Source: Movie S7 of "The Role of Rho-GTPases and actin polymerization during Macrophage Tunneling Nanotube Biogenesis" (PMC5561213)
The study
The authors use cultured mouse macrophages (RAW/LR5, a subline of RAW 264.7) to study tunneling nanotubes (TNTs): long, thin, actin-containing membranous structures, at least 8 µm long, that connect two cells and lie above the substrate. They ask how these form and which actin regulators are involved. Two models had been proposed in other cell types: protrusion from one or both cells, or touching cells moving apart and drawing out a membrane tube.

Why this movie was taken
It is part of the basic live description of TNTs. It is a single-panel, label-free differential interference contrast (DIC) time-lapse of RAW/LR5 cells; no inhibitor or knockdown is mentioned. Grey shading is optical relief, not a fluorescent signal. There are 24 frames. Frame interval and scale bar length are not given for this movie; other live imaging in the paper used 10 s intervals for 10 min at 60x. No clock is printed.

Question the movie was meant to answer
How do thin structures in the space between neighbouring macrophages behave over time, and how might a connection between two cells arise?

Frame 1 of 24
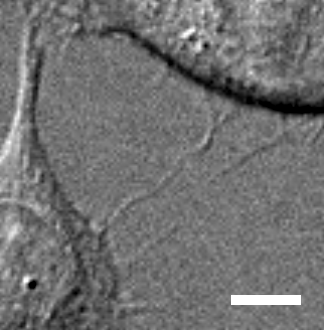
Two macrophages face each other across a narrow gap, already linked, or nearly so, by fine processes whose origin this movie may help reveal. Macrophages constantly remodel the actin cortex under their membrane: branched actin pushes out ruffles and lamellae, while bundled actin supports filopodia, and Rho-family GTPases help decide where each forms. A tunneling nanotube could arise when such a protrusion reaches and joins a neighbour, or when touching cells separate and draw out a membrane tether.

The thick neighbour has a steep edge, giving strong DIC relief, whereas the other cell is spread thinly around its granular interior and extends a stout, tapering arm toward the neighbour. From a small peak on the spread cell's margin, a thin, gently wavy process crosses most of the gap, then bends and seems to fork close to the thick cell. Its slack course suggests it is not under strong tension. A second, fainter fibre leads from near the thick cell and fades out in the gap, and short spikes fringe the spread cell.

One frame cannot show which cell built the long process, whether its membrane is continuous with both cells, or whether it lies above the substrate, so it remains only a candidate nanotube.

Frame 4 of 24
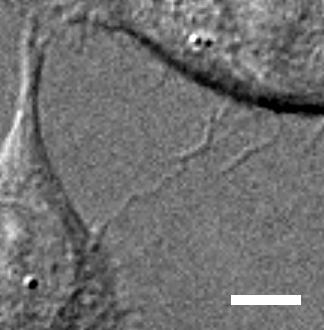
Both macrophages keep remodelling their thin processes while their bodies barely move, so any change in the link here comes from the processes themselves, not from cells pulling apart. The bent segment rooted at the thick cell now reaches further toward the spread cell as a kinked fibre. The spread cell's finer process, still rising from its marginal peak, meets or passes just beside that fibre's end in mid-gap. My first note treated this as one long process; it may instead be two, one from each cell, that overlap or touch. DIC cannot tell contact from membrane fusion.

The apparent fork near the thick cell has resolved into a single path, and the second fibre flexes but persists. The spread cell's marginal spikes are less stable: one lengthened and then shortened, and a faint one facing the gap disappeared, by retraction or by leaving focus. Such turnover would fit filopodia-like actin bundles that assemble and disassemble, with those touching something perhaps lasting longer.

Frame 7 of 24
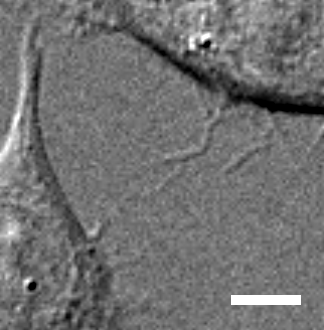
The visible link between the two macrophages is lost, and it fails near the spread cell. The fine process first still ran from the spread cell's marginal peak to the thick cell's kinked fibre. One frame later only a short stump remained on the peak, while the outer stretch hung from the fibre as a curved branch with a free end, which then became straighter and fainter. Meanwhile the kinked fibre shows a free tip of its own, which runs out past this junction toward the spread cell within one frame and later shortens a little, as a filopodium-like probe might.

This weakens my suggestion that the fine process belonged to the spread cell: it may be a branch of the thick cell's fibre that had touched the peak and let go. A spread-cell process that broke while stuck to the fibre would look similar. A segment that merely lost contrast could also mimic a break, since in a companion control movie DIC barely shows processes that a membrane marker reveals clearly. The bodies barely moved and the remnant stayed in mid-gap, so strong pulling seems unlikely; weak adhesion or local actin disassembly is more plausible.

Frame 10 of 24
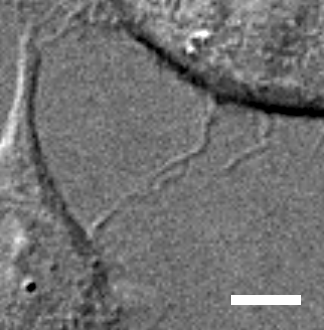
The two macrophages regain a visible link without their bodies closing or widening the gap, so contact between thin processes, rather than cell separation, explains this change. One frame after the stump stage a process again spans from the spread cell's peak, along the older side branch. The kinked fibre's own tip then lengthens or swings down until it appears to join that process further out, leaving a narrow loop. That overlap favours two or more processes meeting and perhaps sticking along their sides, possibly through actin-driven growth plus adhesion; fusion remains unseen.

Sideways movement may help. Since frame 1 the fibre's root has slid along the thick cell's margin toward the spread cell's arm by over a quarter of the scale bar, with the second fibre's root in step, while the cell interior moved far less. Cortical flow could carry both roots, although flow was not imaged.

Because the spread-cell stretch returned so fast along nearly its old path, my earlier "loss" may have been partly lost contrast, though rapid regrowth is possible.

Near the tip of the spread cell's arm, a fine strand becomes visible toward the thick cell's thin margin, a possible second contact. Meanwhile a marginal spike came and went, whereas the second fibre persists without reaching across.

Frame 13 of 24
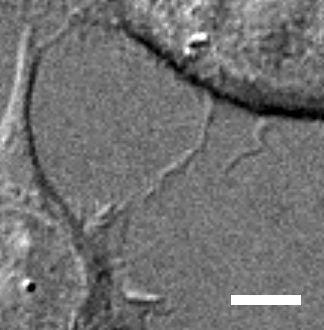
The spread macrophage now protrudes its margin around the foot of the link, while the link itself holds. The loop seen at frame 10 closed within a frame, leaving one strand with a short side stub that then faded. This fits processes zippering together by adhesion, though the side branch could instead have retracted. The joined strand runs a fairly direct course to the marginal peak, with the cell bodies still nearly stationary.

The protrusion comes later and quickly: a curled ridge appears beyond the spread cell's lower margin, then sharpens into a steep fold, while a short, thick projection rises beside the link's base. These look like membrane ruffles, probably driven by branched actin of the Rac–Arp2/3 kind. Ruffling may broaden the link's root, but whether contact triggered it is unknown, since the lower fold lies away from the link.

The thick cell's second fibre bends more sharply near its root, probably because that root keeps sliding along the margin toward the spread cell's arm while the fibre's outer part hardly moves. It may therefore be held or dragged along its length, though it still shows no partner. The strand by the arm tip persists.

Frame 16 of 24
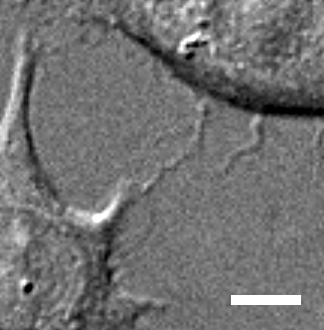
The spread macrophage is now pushing a sheet of cytoplasm out along the link, so the cell itself takes over part of the distance a thin process had bridged. The short projection at the link's base became a steep ridge within one frame. It then joined the neighbouring margin as a curved fold and thickened into a broad cone that tapers into the strand. This supports my suggestion that ruffling widens the link's root. Branched actin growth is the likely engine. The link may guide or anchor the advancing edge: other macrophages send lamellipodia along filopodia that have caught bacteria (PMC3791455), but guidance here remains a guess.

As the sheet advances, the remaining strand looks fainter and waviest at frame 15, yet it stays about 5–7% longer than the straight line between its ends, much as before. It keeps its slack rather than gaining or losing much, which again argues against a tether being stretched between separating cells. A very faint side strand may appear near its bend.

The lower fold flattens into a pointed margin, as a ruffle settling into a lamella might. The strand by the arm tip has broken up and faded, so that possible second contact was short-lived or lost contrast, while the thick cell's second fibre still ends freely.

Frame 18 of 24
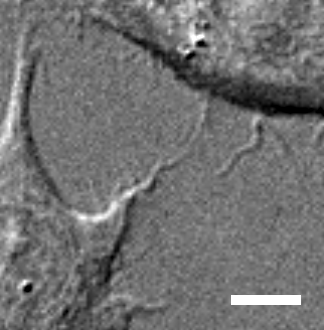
The spread macrophage turns its ruffling outgrowth into a smooth, triangular lamella whose tip runs further along the link. The change comes in two steps. The steep ridge first breaks up into a lumpy crest, with short fingers pointing along the strand. Within one more frame the margin fills out toward the lower side, and its upper edge continues without a visible break into a thickened stretch of the link. Branched actin probably fills the sheet between the fingers as the ruffle settles. Its nearly straight lower-side edge could mean the margin is held taut between the link and the cell body, though adhesion was not imaged.

The thickening reaches about mid-gap, either because cytoplasm and actin enter the strand or because the lamella folds around it. Beyond it the link stays thin, bent and curved, so strong pulling still seems unlikely. The faint side strand is no longer clear, and the thick cell's second fibre has straightened somewhat but still ends freely.

At the spread cell's arm, a strand shows for one frame only, leaving nearer the arm's tip than the one that faded by frame 16. It is probably another brief process rather than the same one returning.

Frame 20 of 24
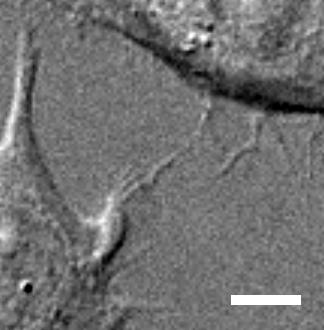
The spread macrophage reverses its advance: the lamella folds into a ruffle and draws back, while the link survives. A steep ridge first rises across the sheet with its tip still far along the strand. One frame later, the tip has pulled back toward the cell and the lower-side margin bulges into a rounded fold. That probably reflects actin disassembly and rearward flow outpacing growth where the edge is poorly anchored, so my settled lamella was only a brief phase.

Where the thickening withdrew, the link reappears as a thin strand with one or two faint parallel strands near its base. This favours the lamella having wrapped or lain along existing fibres over lasting filling of the strand, though fibres left behind by retraction could look alike. The strand runs straighter through mid-gap, perhaps tugged by the retreating edge, but stays kinked near the thick cell.

The lower pointed margin also recedes. Fine processes beside the thick cell's second fibre become clearer, by growth or focus; that fibre still ends freely.

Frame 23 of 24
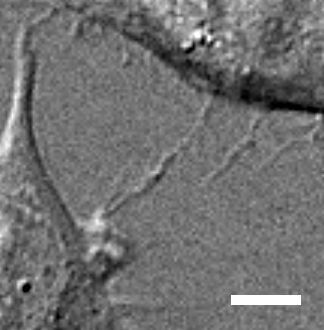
The spread macrophage dismantles the ruffle at the link's base, yet the link outlasts it. The fold first stretches into a steep ridge aligned with the strand, then within one frame breaks into lumps that sink back toward the margin. Branched actin is probably disassembling while membrane folds back into the cell. The uncovered base shows two closely spaced strands meeting further out, which strengthens the view that the lamella lay over existing fibres.

The link's course is smoother near the thick cell and its excess length falls to about 1%, without the gap widening, so slack has probably been taken up. A small mid-gap swelling sharpens with little net movement: perhaps overlapping processes or trapped cytoplasm, but not evidence of cargo transport.

The thick cell is still probing. Its second fibre is visible further into the gap but still ends freely, and another fibre beside it now points toward the spread cell, by growth or by swinging into view. A strand again seems to reach from the spread cell's arm to the thick cell's margin. It leaves nearer the arm's tip than the one lost by frame 16, close to where the brief strand of frame 17 arose, so this is probably a new contact or that later one refocused. Membrane fusion remains unseen.

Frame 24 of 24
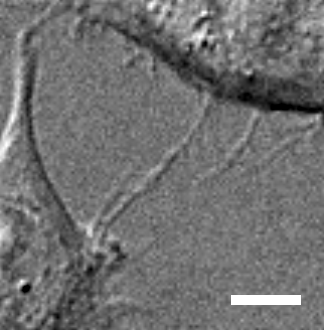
The spread macrophage has withdrawn most of the ruffle from the link's base, leaving at least two fine strands with separate roots on its margin. The main strand continues to the thick cell, while its neighbour runs alongside and fades near mid-gap, so whether they join there is less certain than I wrote at frame 23. The bare strands further support a lamella that advanced over existing fibres and then drew back, probably as its branched actin disassembled.

The mid-gap swelling largely fades within one frame, while a smaller one nearer the thick cell remains, and the link becomes a smooth, gentle arc less than 1% longer than a straight line. Overlapping processes may have realigned, or trapped cytoplasm dispersed; a focus change could contribute.

The thick cell's second fibre now curves smoothly and its neighbour looks longer, but neither visibly reaches the spread cell. The arm-tip connection looks thicker, perhaps because the arm is extending along it.

Across the movie, contact between probing processes explains the link better than cells separating, but its first origin, membrane continuity and height above the substrate remain unseen.

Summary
Macrophages probe their surroundings with slender, filopodia-like processes and broad ruffles, probably built from bundled and branched actin respectively. Here, two nearly stationary cells were already linked, or almost so, at frame 1. By frame 7 the visible link had failed near the spread cell, leaving a stump on its margin and a branch in mid-gap, while the thick cell's kinked fibre kept a probing tip of its own. By frame 10 a process again crossed from the spread cell and appeared to meet that fibre, although changing visibility may explain part of this loss and return. By frame 13 the overlapping processes looked like one strand. Meanwhile the roots of the thick cell's fibres slid along its margin toward the spread cell's arm. The spread cell then ruffled at the link's base, pushed a cone of cytoplasm along it (frame 16) and formed a brief lamella (frame 18). This folded and withdrew (frames 20–24), leaving at least two closely spaced strands rooted on the spread cell. The main strand still reached the thick cell as a smooth arc, while the thick cell's second fibre lasted throughout without visibly reaching its partner.

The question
Partly answered. The thin processes bend, lengthen, slide along the cell margin, disappear and return, and some outlast the ruffles around them. Frames 7–13 best show how a connection might arise: processes meet across the gap and appear to join while the cell bodies keep their distance. That favours protrusion and contact for this reconnection over separation of touching cells. A companion movie with a membrane marker also shows one macrophage's protrusion reaching its neighbour. However, the initial link predates the movie, its builder is uncertain, and apparent breaking or regrowth could be a visibility change: in a companion control, DIC barely shows processes that the membrane marker reveals. DIC shows neither membrane fusion nor actin, and height above the substrate is unknown. The link is therefore a candidate nanotube, and one cell pair cannot exclude the separation route elsewhere.

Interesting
1. The ruffle follows the link outward and retreats without destroying it (frames 13–24). The strand may guide lamellar growth, as filopodial contacts guide lamellipodia toward bacteria in other macrophages (PMC3791455), or the ruffle may have arisen there by chance. I am confident of the sequence but not of guidance. Imaging actin and membrane in 3D while severing the strand with a laser would test it.

2. The link loses its slack without the gap widening: its excess length falls from about 5–7% (frames 11–17) to under 1% (frame 24). The free-ended second fibre also changes from kinked to smooth as more of it becomes visible. Because that fibre has no visible partner, pulling between the cells may not explain both. Filopodia of other cells can buckle and coil as their actin shaft twists (PMC8960877), so twist, growth, stiffening or tilt could contribute. I am confident of the straightening, less of its cause; a membrane-tension probe and laser cutting could separate these.

3. The roots of both fibres slide together along the thick cell's margin toward the spread cell's arm, by over a third of the scale bar (frames 1–16), about three times the drift of the cell interior, then largely stop. The second fibre's outer part stays nearly in place, so the sliding root probably puts the kink in it, and sliding may have helped bring the link's processes together. I am confident of the slide but not of the cause: cortical flow or cell rotation could produce it. Tracking cortical actin and membrane-bound beads would test this.

